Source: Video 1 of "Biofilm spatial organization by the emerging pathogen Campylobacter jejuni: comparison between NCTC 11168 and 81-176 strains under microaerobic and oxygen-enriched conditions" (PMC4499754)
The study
The authors grow static biofilms of two C. jejuni strains in BHI at 37°C in 96-well polystyrene plates with a thin clear base, under different controlled gas mixtures, and compare their structure by confocal microscopy.

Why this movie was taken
It is one of four videos of live cells in or around biofilms after 48 h of cultivation, covering two strains at two positions (bottom of the well, middle part of the biofilm). From the text, this one is wild-type strain 81-176 at the bottom of the well; the file itself carries no label. The gas mixture is not stated for the videos (probably microaerobic: 5% O2, 10% CO2, 85% N2). Green is Syto 9, a cell-permeable dye that stains nucleic acids, so it marks cells and any extracellular DNA. Single panel, 512 × 512 pixels, 37 frames, 40x water-immersion objective. Frame interval and scale are not given; the study's z-stacks covered 375 × 375 µm, but the movie may be zoomed differently.

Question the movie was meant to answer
Do individual cells at this position in the well change position over time, and if so, which ones and how?

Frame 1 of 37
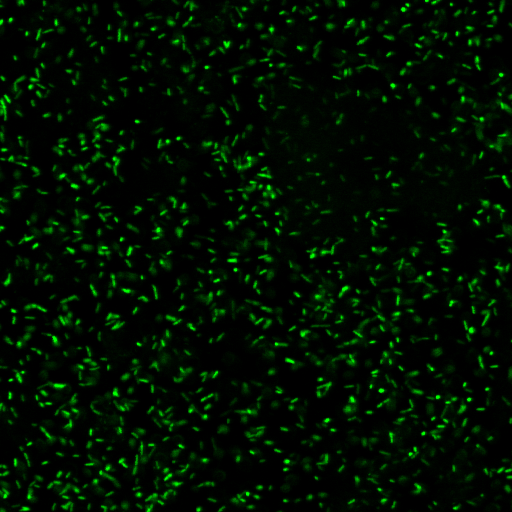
Campylobacter jejuni 81-176 has had 48 h to settle and grow on the plastic base of the well, and its cells now form a broad, loose carpet rather than a tightly packed film. This microaerophile is a slender curved or spiral rod that typically carries a flagellum at each pole. From other work, flagella both drive swimming and help cells attach and gather, while matrix, including extracellular DNA, helps hold a biofilm together. A cell at the base could therefore be glued down, tethered at one point and wobbling, or swimming freely between fixed neighbours, and the movie will test which.

Syto 9 marks mostly separate short rods lying flat in all directions, so neither growth nor flow has aligned them. Some longer, kinked rods are probably cells still joined after division, and small clusters suggest local adhesion or growth in place. Compact round spots could be coccoid cells, a form linked to ageing or oxidative stress, or rods standing on end. Dim, blurred cells probably sit just above the focal plane. A thinly populated patch shows colonization is uneven. No dense network of stained extracellular DNA is evident. One frame cannot separate attached from motile cells; later positions must do that.

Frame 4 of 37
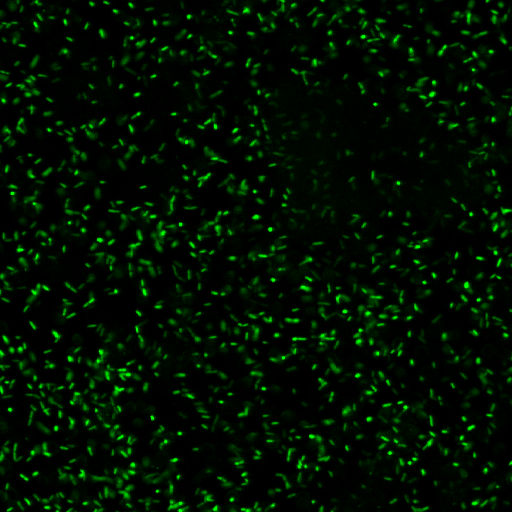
Most 81-176 cells here are mobile rather than glued down. From each frame to the next, nearly the whole arrangement of rods is replaced, and only a few per cent more cells are found again in place than lookalikes would give by chance, while overall crowding stays similar. The cells show no shared shift or alignment, which argues against stage drift or bulk flow. Flagellar swimming is the likeliest cause, with cells also entering and leaving the thin focal plane. Brownian motion could contribute, and without a frame interval neither speed nor individual paths can be read. My earlier "settled carpet" therefore overstated attachment.

A small minority does stay put. A broad, round body to the right of the lower centre and a compact spot near the top right corner hold the same place in all four frames while rods pass around them. They could be coccoid cells, rods held end-on or dead cells stuck to the plastic. Faint grainy patches at lower left also recur, possibly matrix or cell debris stained by Syto 9.

The thinly populated area stays put while its cells change, so something local, perhaps an obstacle, matrix or uneven base, probably keeps cells scarce or out of focus there.

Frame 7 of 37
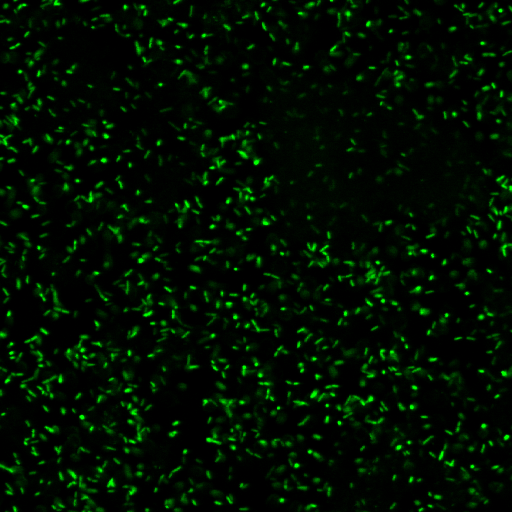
The 81-176 population at the base keeps reshuffling while its overall crowding holds steady. Almost no rod can be matched from one frame to the next, and neighbours change position and angle independently, so this is not flow or growth. Flagellar swimming remains the best explanation, though exchange with cells just above the focal plane must contribute. The crisp outlines do not mean the cells are still, because the laser probably crosses each one very briefly.

Small groups, such as the splayed cluster below the sparse area, have no clear counterpart one frame earlier. They could be brief contacts or chance overlaps; nothing yet shows lasting aggregation. In the lower left, a nearly cell-free gap opens among the crowded rods and lasts across these frames, although the cells around it are replaced. Local thinning can therefore outlive individual positions, as expected when moving cells redistribute by chance.

The round body right of the lower centre and the compact spot near the top right corner have not moved, so a few immobile cells or remains are embedded in this traffic.

The sparse area persists while a changing set of mostly dim cells appears within it. It therefore probably limits occupancy, or lies at a different depth, rather than excluding cells completely.

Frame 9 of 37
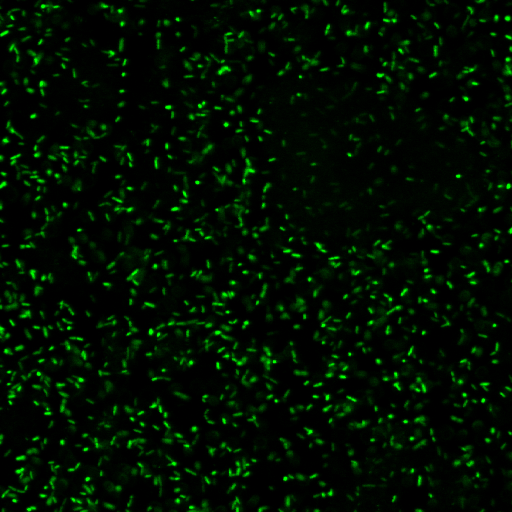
The 81-176 cells at the base keep changing places and show no sign of settling. Across two successive frames almost every rod is replaced, in no common direction. The splayed cluster below the sparse area is already gone one frame later, which favours a brief encounter or chance overlap over an adhesive microcolony. The cell-free gap in the lower left is also filling, so moving cells restore the crowding there. Flagellar swimming, probably with exchange through the focal plane, still explains this best.

New lines of cells appear in the current frame: a row of spots and short rods near the upper left, and a long, segmented curve left of centre. Neither has a clear counterpart one frame before. They could be undivided chains passing through, chance alignments, or single swimmers recorded repeatedly as the laser scans, so they are not evidence of ordered biofilm structure.

The grainy patch at lower left and the sparse area remain recognizable. So do the round body right of the lower centre and the compact spot near the top right corner, which have kept their places in every frame so far. The steadiest features are thus places on the base and a very few immobile cells or remains, not the rods between them.

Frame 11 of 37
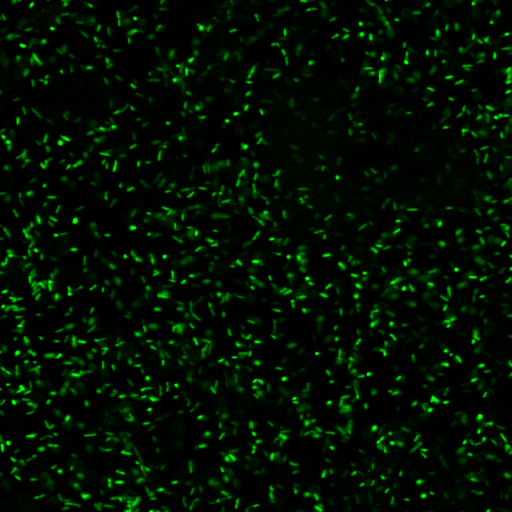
The 81-176 cells at the base are still exchanging places, and the lines seen last time were not durable structures. Both the row of spots and the segmented curve disappear by the next frame, with no recognizable displaced copy. This weakens any reading of them as cells held in chains by matrix, though mobile undivided chains remain possible.

Other brief groupings replace them, including a ladder of parallel rods left of the sparse area's lower edge and a stack of curved segments in the lower centre. The repeated, similar shapes could be one moving or turning cell recorded on successive scan lines, so they need not be several cells adhering. The stack runs beside the round body that has held its place since the start; passing cells therefore meet a fixed object there, but whether they touch it cannot be told.

Crowding stays broadly similar and the rods share no direction, so swimming, with exchange through the focal plane, remains likely. The sparse area again holds a few, mostly dim cells: its local limit on occupancy or focus outlasts its occupants.

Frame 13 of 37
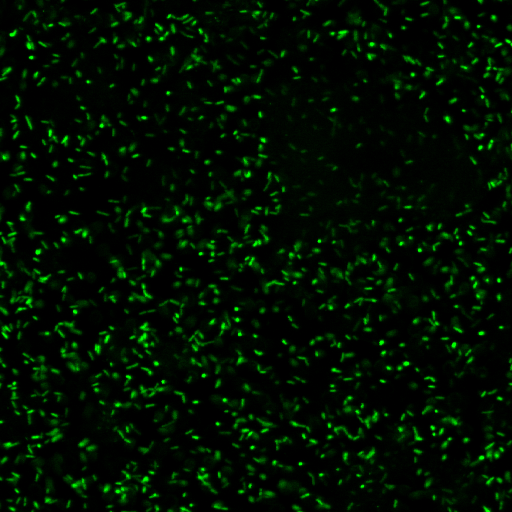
The 81-176 cells keep exchanging places at the base, and even their tightest groupings fail to last. The ladder left of the sparse area and the curved stack in the lower centre are both gone one frame later, although the round body beside the stack stays where it was. New kinked strings and arcs, including a zigzag in the lower centre-right, have replaced them without a recognizable precursor. This repeated turnover suggests that contacts between cells here are too weak or too brief to build microcolonies, although some strings may be single swimmers recorded more than once.

The grainy patch at lower left keeps its position while rods around it change, which strengthens the reading of immobile residue or matrix, perhaps with bound nucleic acid.

The sparse area also persists, with scattered dim rods and a very faint haze that has lain in the same part of it since the start. Passing out-of-focus cells would shift from frame to frame, so a thin layer of stained matrix or residue is the better guess. Either could make a region that swimmers enter but rarely occupy in focus.

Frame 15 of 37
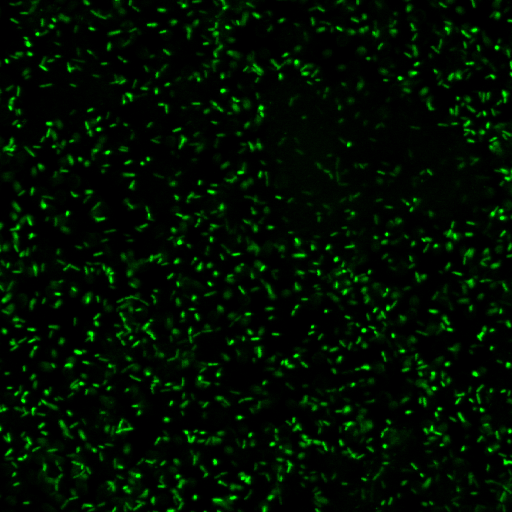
The 81-176 cells at the base are still swapping places at the same pace, with no common heading and little sign of more cells settling. The zigzag in the lower centre-right vanished within one frame. A beaded arc left of centre, a small triangle of rods in the lower left and an upright string near the top are the newest groupings. None has a secure precursor, so they are probably passing swimmers, some perhaps recorded more than once, rather than cells bonded by matrix.

What stays is the substrate pattern and a few held bodies. The round body right of the lower centre keeps its place, and a compact cell at the upper edge of the sparse area has recurred in nearly the same spot for several frames, so it may have attached. The sparse area again holds a few mostly dim rods, and the lower-left grainy patch is still faintly recognizable. A second faint, grainy patch toward the lower right seems to hold its place across these frames while nearby cells change. Small deposits of residue or matrix may therefore dot the base, although Syto 9 alone cannot distinguish extracellular DNA from remains of dead cells.

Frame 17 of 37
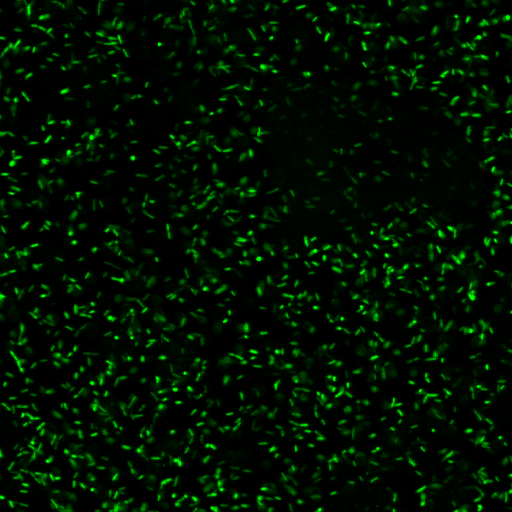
The 81-176 cells keep reshuffling at the base, with little overall change in crowding or behaviour. The beaded arc, triangle and upright string all dissolved by the next frame, and new shapes, including a ring and a triangle of rods beside the sparse area's left edge, appeared without a recognizable precursor. Closed shapes like these probably arise from crossing cells or one swimmer recorded more than once, so they are not yet evidence of adhesion. A long, thin cell has meanwhile entered at the top edge, left of the sparse area: only its end showed one frame earlier, and it now lies wholly inside. It could be a filament or an undivided chain.

Small gaps among the rods below the sparse area fill and open elsewhere, as expected if moving cells keep redistributing. The sparse area itself persists, with changing dim rods and its faint haze, so random crowding alone is unlikely to explain it.

The grainy patches at lower left and lower right are hard to see where rods now lie over them, but they have not moved, and a similar speckled patch near the top edge also stays put. Several small immobile deposits, matrix or dead-cell residue, therefore probably lie on the base beneath the traffic.

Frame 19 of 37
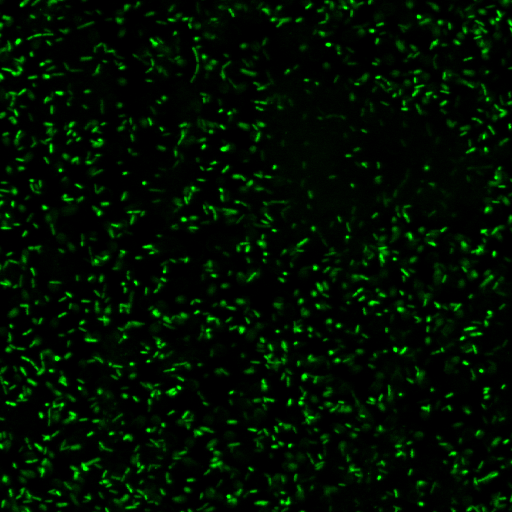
Most 81-176 cells still exchange places with every frame, but one elongated cell or chain moves slowly enough to follow. The long cell that entered at the top edge has moved away from that edge and keeps almost the same place over the last two frames while its bend and tilt change. It is about four times the length of a typical rod, so a chance lookalike is improbable. It is neither rigidly stuck nor swimming like its neighbours. It could be a filament or undivided chain slowed by its length, or one loosely tethered to the base. In other broth cultures, C. jejuni becomes filamentous as it enters stationary phase (PMC4485223), which would fit a 48 h culture.

The ring and triangle beside the sparse area are gone within one frame, so they show no lasting adhesion. The sparse area persists, now crossed by a few long, dim threads, probably elongated cells or swimmers slightly out of focus rather than matrix strands, since they have no clear earlier counterpart.

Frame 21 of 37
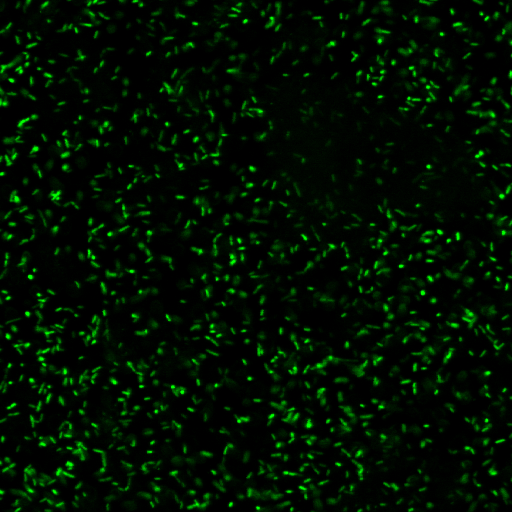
Most 81-176 cells continue to exchange places, but one compact cell is now a good candidate for attachment. In the right-hand part of the sparse area, a bright spot holds essentially the same position through three successive frames while nearby rods come and go. It could be a coccoid cell or a rod held end-on by one pole; Syto 9 shows neither the means of attachment nor whether the cell is alive. With few neighbours, chance replacement is less likely here than in the crowded regions.

The long cell near the top is still there but dimmer. It turned to the opposite tilt one frame ago and has now moved away from the top edge, toward the crowded upper left, as a thin curve. It has therefore probably tipped partly out of focus while gliding or drifting slowly, and it does not behave like a cell fixed at one point.

The lower-left grainy patch is again recognizable in all three frames as rods move around it. This supports a small immobile deposit, perhaps matrix or dead-cell residue.

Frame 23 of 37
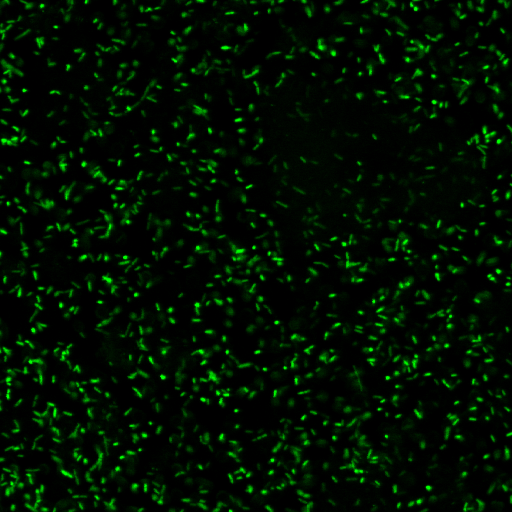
Most 81-176 cells at the base are still exchanging places within a single frame, with no common heading or net settling. The compact cell on the right of the sparse area stays in place but changes outline, from round to oval to a short rod lying flat. The simplest reading is one rod, first held end-on by a pole and now tipping over onto its side, so the coccoid reading weakens.

A small tilted rod farther left in the sparse area also recurs in nearly the same place through all three frames. It may be held to the plastic or slowed by surrounding matrix, although surface chemistry and viability remain unknown.

In the crowded upper left, a long curved string continues the filament that entered from the top edge. It lay a little nearer that edge one frame earlier, and it now has two or more stained segments. It has crossed several rod lengths since it was nearly still, so a slowly moving filament or undivided chain is likelier than a tethered one.

The lower-left grainy patch is faint but still recognizable, and the sparse area persists, so these local features again outlast most cells.

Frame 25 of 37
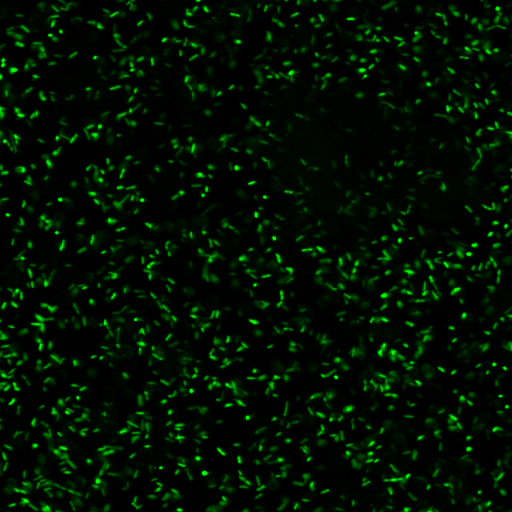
Most 81-176 cells at the base still swap places within one frame, but a slower minority of long cells or chains now looks secure. The filament in the crowded upper left has a counterpart in three successive frames; it moved about one rod length, then hardly at all, and ends as a shorter, straighter segment. It has thus slowed after its passage from the top edge. At the right margin of the sparse area, a bent, nearly upright string also recurs with the same kink while the rods splayed around it disperse. These could be filaments or undivided chains slowed by extra drag, or cells loosely held at one end.

The compact cell on the right of the sparse area is gone one frame after it lay flat, so its hold was temporary. The small tilted rod farther left again lies almost where it was, at a similar tilt, and a compact cell toward the middle has become sharp in a place where a dim blur lay before. Both may be held. The sparse area persists around them, and the population shows neither a common heading nor lasting compact clusters. Mobility at the base is therefore probably mixed: many fast-moving cells, with a few slow or held ones.

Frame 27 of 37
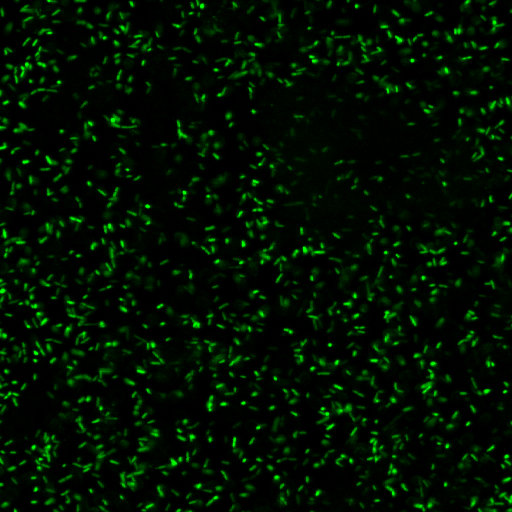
The 81-176 population at the base still exchanges most of its cells within one frame, with no common heading, so fast swimming, with exchange through the focal plane, remains the main behaviour. A cell-free pocket in the crowded lower left filled by the next frame while gaps opened elsewhere. Unlike the persistent sparse area, such pockets look like chance spacing among moving cells.

The slow minority gains support. In the upper left, the filament has a counterpart in all three frames, first tilted one way, then the other, and now arched, with little change of place. It has probably halted on a loose attachment or contact about which it pivots. The bent string at the right margin survives only as short hooked pieces near the same spot, so its continuation is uncertain.

In the sparse area, the compact cell toward the middle keeps its place in all three frames and is now the best attachment candidate. The small tilted rod farther left is gone, which suggests release or a loss of focus. A dim rod in the area's upper left recurs with only a small change in tilt, so it may also be held.

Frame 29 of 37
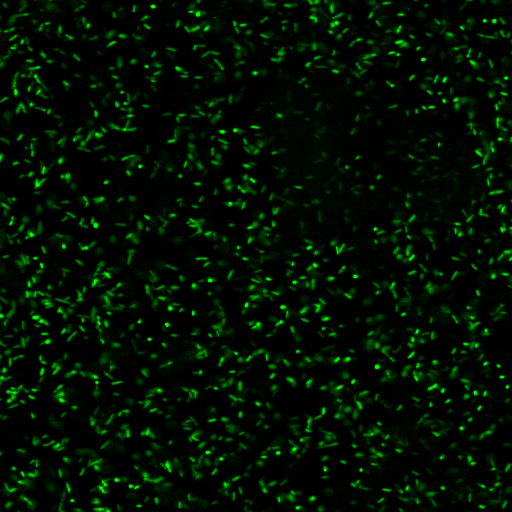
Most 81-176 cells again exchange places within one frame, with no common heading, while a slow or tethered minority becomes more convincing. In the upper left, the arched filament stays almost in place through three frames as its curve flattens, and a short upright piece now lies against it. A passing swimmer would be unlikely to recur there so often, so a filament or undivided chain flexing on a loose hold is probable.

At the lower left edge of the sparse area, a long dim rod recurs in all three frames, and its tilt reverses after the first. That fits a cell slowed, or held at one point but free to pivot. The compact cell toward the middle of the sparse area again keeps its place and stays sharp, so it is the firmest sign of attachment here. The rod in the area's upper left may also persist, but faintly. A tiny speck nearby does not move at all and could be residue, which also indicates that the base itself is not drifting.

In the crowded lower left, an upright beaded string appeared and vanished, so most groupings remain transient.

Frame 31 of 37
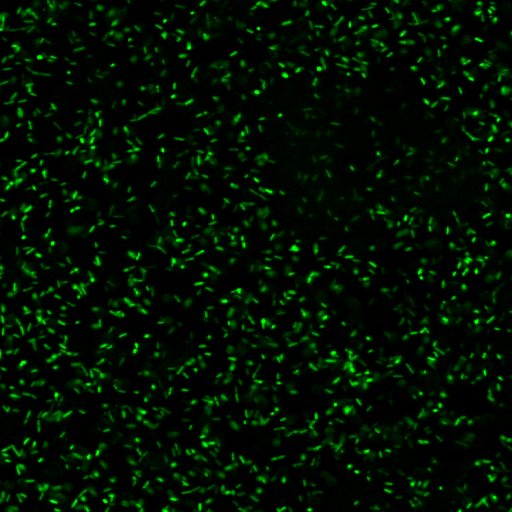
Most 81-176 cells still exchange places within one frame, and one of the slow ones has let go. In the upper left, the arched filament stays almost in place for one more frame, then lies straightened and tilted, displaced toward the sparse area by a few rod lengths. Its unusual length and segmentation make this the same object, so its hold was loose and it can still move, though far less than its neighbours. Nearer the left edge, a second long, thin string recurs with little change of place and may be another slowed filament.

The pivoting rod at the sparse area's lower left edge has a plausible brighter counterpart one frame later, shifted outward into the crowd, and is then lost.

In the sparse area, the compact cell toward the middle keeps its place, now with a short rod beside it, and a small cell at upper left holds nearly the same spot through this interval. Both are good attachment candidates. At the area's upper right margin, hooked strings recur close together and now outline a ring. They could be a slowly coiling filament, or several cells crossing. The crowded regions show no lasting clusters.

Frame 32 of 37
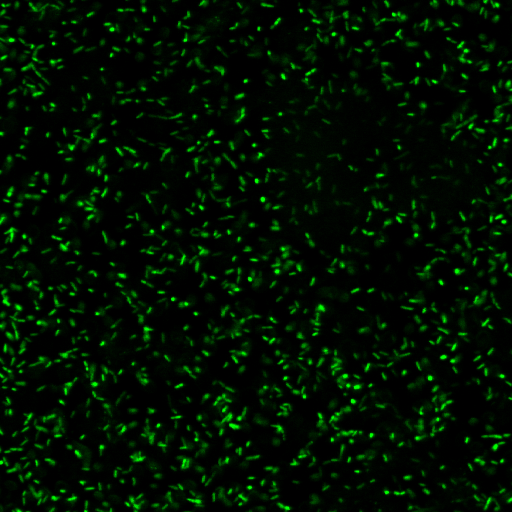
Most 81-176 cells at the base again exchange places within a single frame, with no common heading, but the slow or held minority gains support. The straight filament in the upper left has a good counterpart, shifted by about a rod length toward the sparse area and now gently bent. It continues to creep in the same direction rather than swim off as its neighbours do, so a filament or undivided chain slowed by its length fits best. The second long string, nearer the left edge, also keeps close to its place while its bend changes.

In the sparse area, the compact cell toward the middle and the small cell at upper left keep their places, and a short rod near the middle also recurs at a similar tilt. All three could be attached to the plastic. At the upper right margin, the ring has opened into a splayed group of long rods, which favours several crossing cells over one coiling filament.

In the crowded lower centre, a zigzag string disappears and new clumps replace it, so contacts there still look brief.

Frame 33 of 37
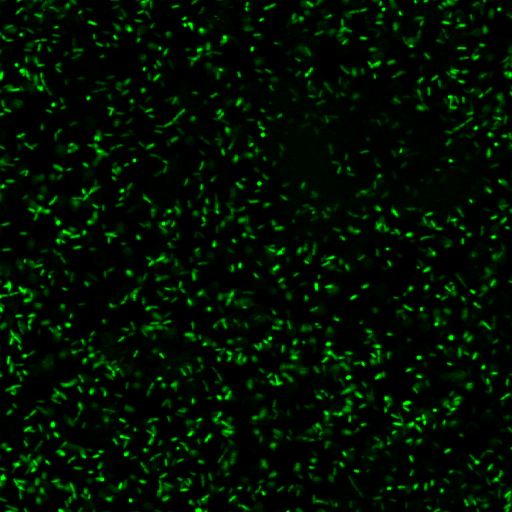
Most 81-176 cells at the base again exchange places within one frame, but a few held or slow cells stand out from that traffic. The filament from the upper left has crept by about another rod length toward the sparse area and now lies just to its left, with one segment bright and sharp and a thinner, dimmer extension at a different angle. It probably consists of two joined cells or segments, one tilted slightly out of focus; Syto 9 would not be expected to reveal a flagellum.

The second long string, nearer the left edge, also has a plausible counterpart, more steeply tilted, consistent with a slowed or loosely held chain pivoting. In the sparse area, the compact cell toward the middle again has not moved. At that area's upper right margin, one long rod keeps its place and tilt while its splayed companions disperse, so passing cells probably built that group around a slower one.

Star-shaped groups newly present at far left have no clear precursor, so they do not show adhesion. The sparse area persists.

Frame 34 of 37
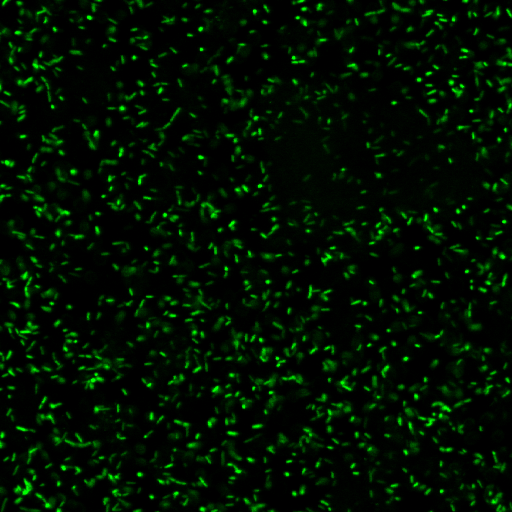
Most 81-176 cells at the base still exchange places within one frame, but two long objects resist that turnover. Left of the sparse area, the filament with its dim extension has stopped creeping and stays almost in place while it tilts more steeply. The second long string, nearer the left edge, also keeps nearly the same position and slope. Their recurrence makes a brief crossing of swimmers less likely and favours slowed or loosely held filaments or undivided pairs with some freedom to pivot. In the lower left, a third long, shallow curve has sharpened where a blurred one lay a frame earlier, so another filament probably settled into focus.

In the sparse area, the compact cell toward the middle holds its position, and two small rods have close counterparts, so a few cells there may be bound to the plastic. By contrast, the long rod at the upper right margin has no secure continuation, which weakens my claim that a slower cell anchored that group.

The star-shaped groups at far left and a cup-shaped cluster in the lower centre disperse, so even tight contacts in the crowded regions remain brief.

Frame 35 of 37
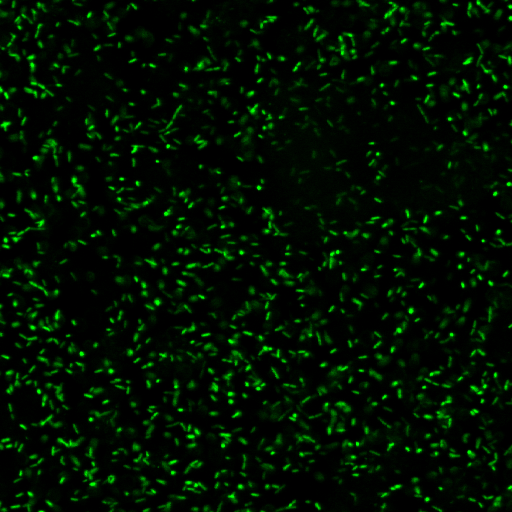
Most 81-176 cells at the base again change places within one frame and share no heading, but the slowed minority looks more secure. The long filament in the crowded region left of the sparse area stays almost in place and tilts slightly more steeply. This fits a filament or undivided pair held loosely enough to pivot, although Syto 9 cannot show the attachment. The long curve in the lower left also recurs close to its place, now more kinked, so it is probably a flexible chain rather than a chance crossing.

At the sparse area's upper right margin, a long rod keeps nearly the same place and slope. Its slope is opposite to that of the rod I followed there earlier, so it is another slow cell and does not rescue that claim. The compact cell toward the middle of the sparse area and a bright one at the left edge have near-exact counterparts, so both may be bound to the plastic.

Elsewhere, the hooked cluster left of the sparse area disperses, while a shallow arc and a forked string appear farther left without clear precursors. Contacts among the mobile cells therefore still look brief, and neither crowding nor the sparse area changes noticeably.

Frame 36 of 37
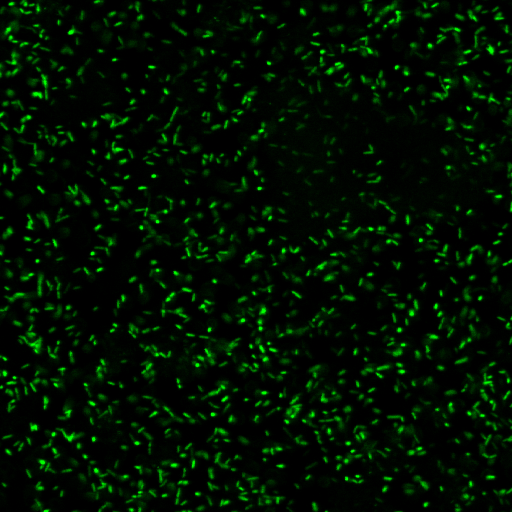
Most 81-176 cells at the base again exchange places within one frame and share no heading, yet a few held or slowed cells remain in that traffic. Left of the sparse area, the long filament stays almost in place and steepens slightly again, but its dim tail is no longer clearly joined and short rods lie nearby. The tail was therefore perhaps a separate cell, which weakens the undivided-pair reading but not the case for a loosely held filament.

The bright compact cell at the sparse area's left edge has another near-exact counterpart. The compact cell toward the middle of that area remains the firmest candidate for attachment, because it has now kept its place for well over ten frames, dim at first and then sharp. The long rod at the upper right margin reappears at a similar slope, slightly displaced, which fits slow drift or a loose tether better than firm binding.

In the lower left, the long kinked curve recurs almost in place for a third frame, so it is a slowed chain or a small adherent cluster rather than a chance crossing. The shallow arc and forked string are gone, and new arcs and chains left of centre have no clear precursor.

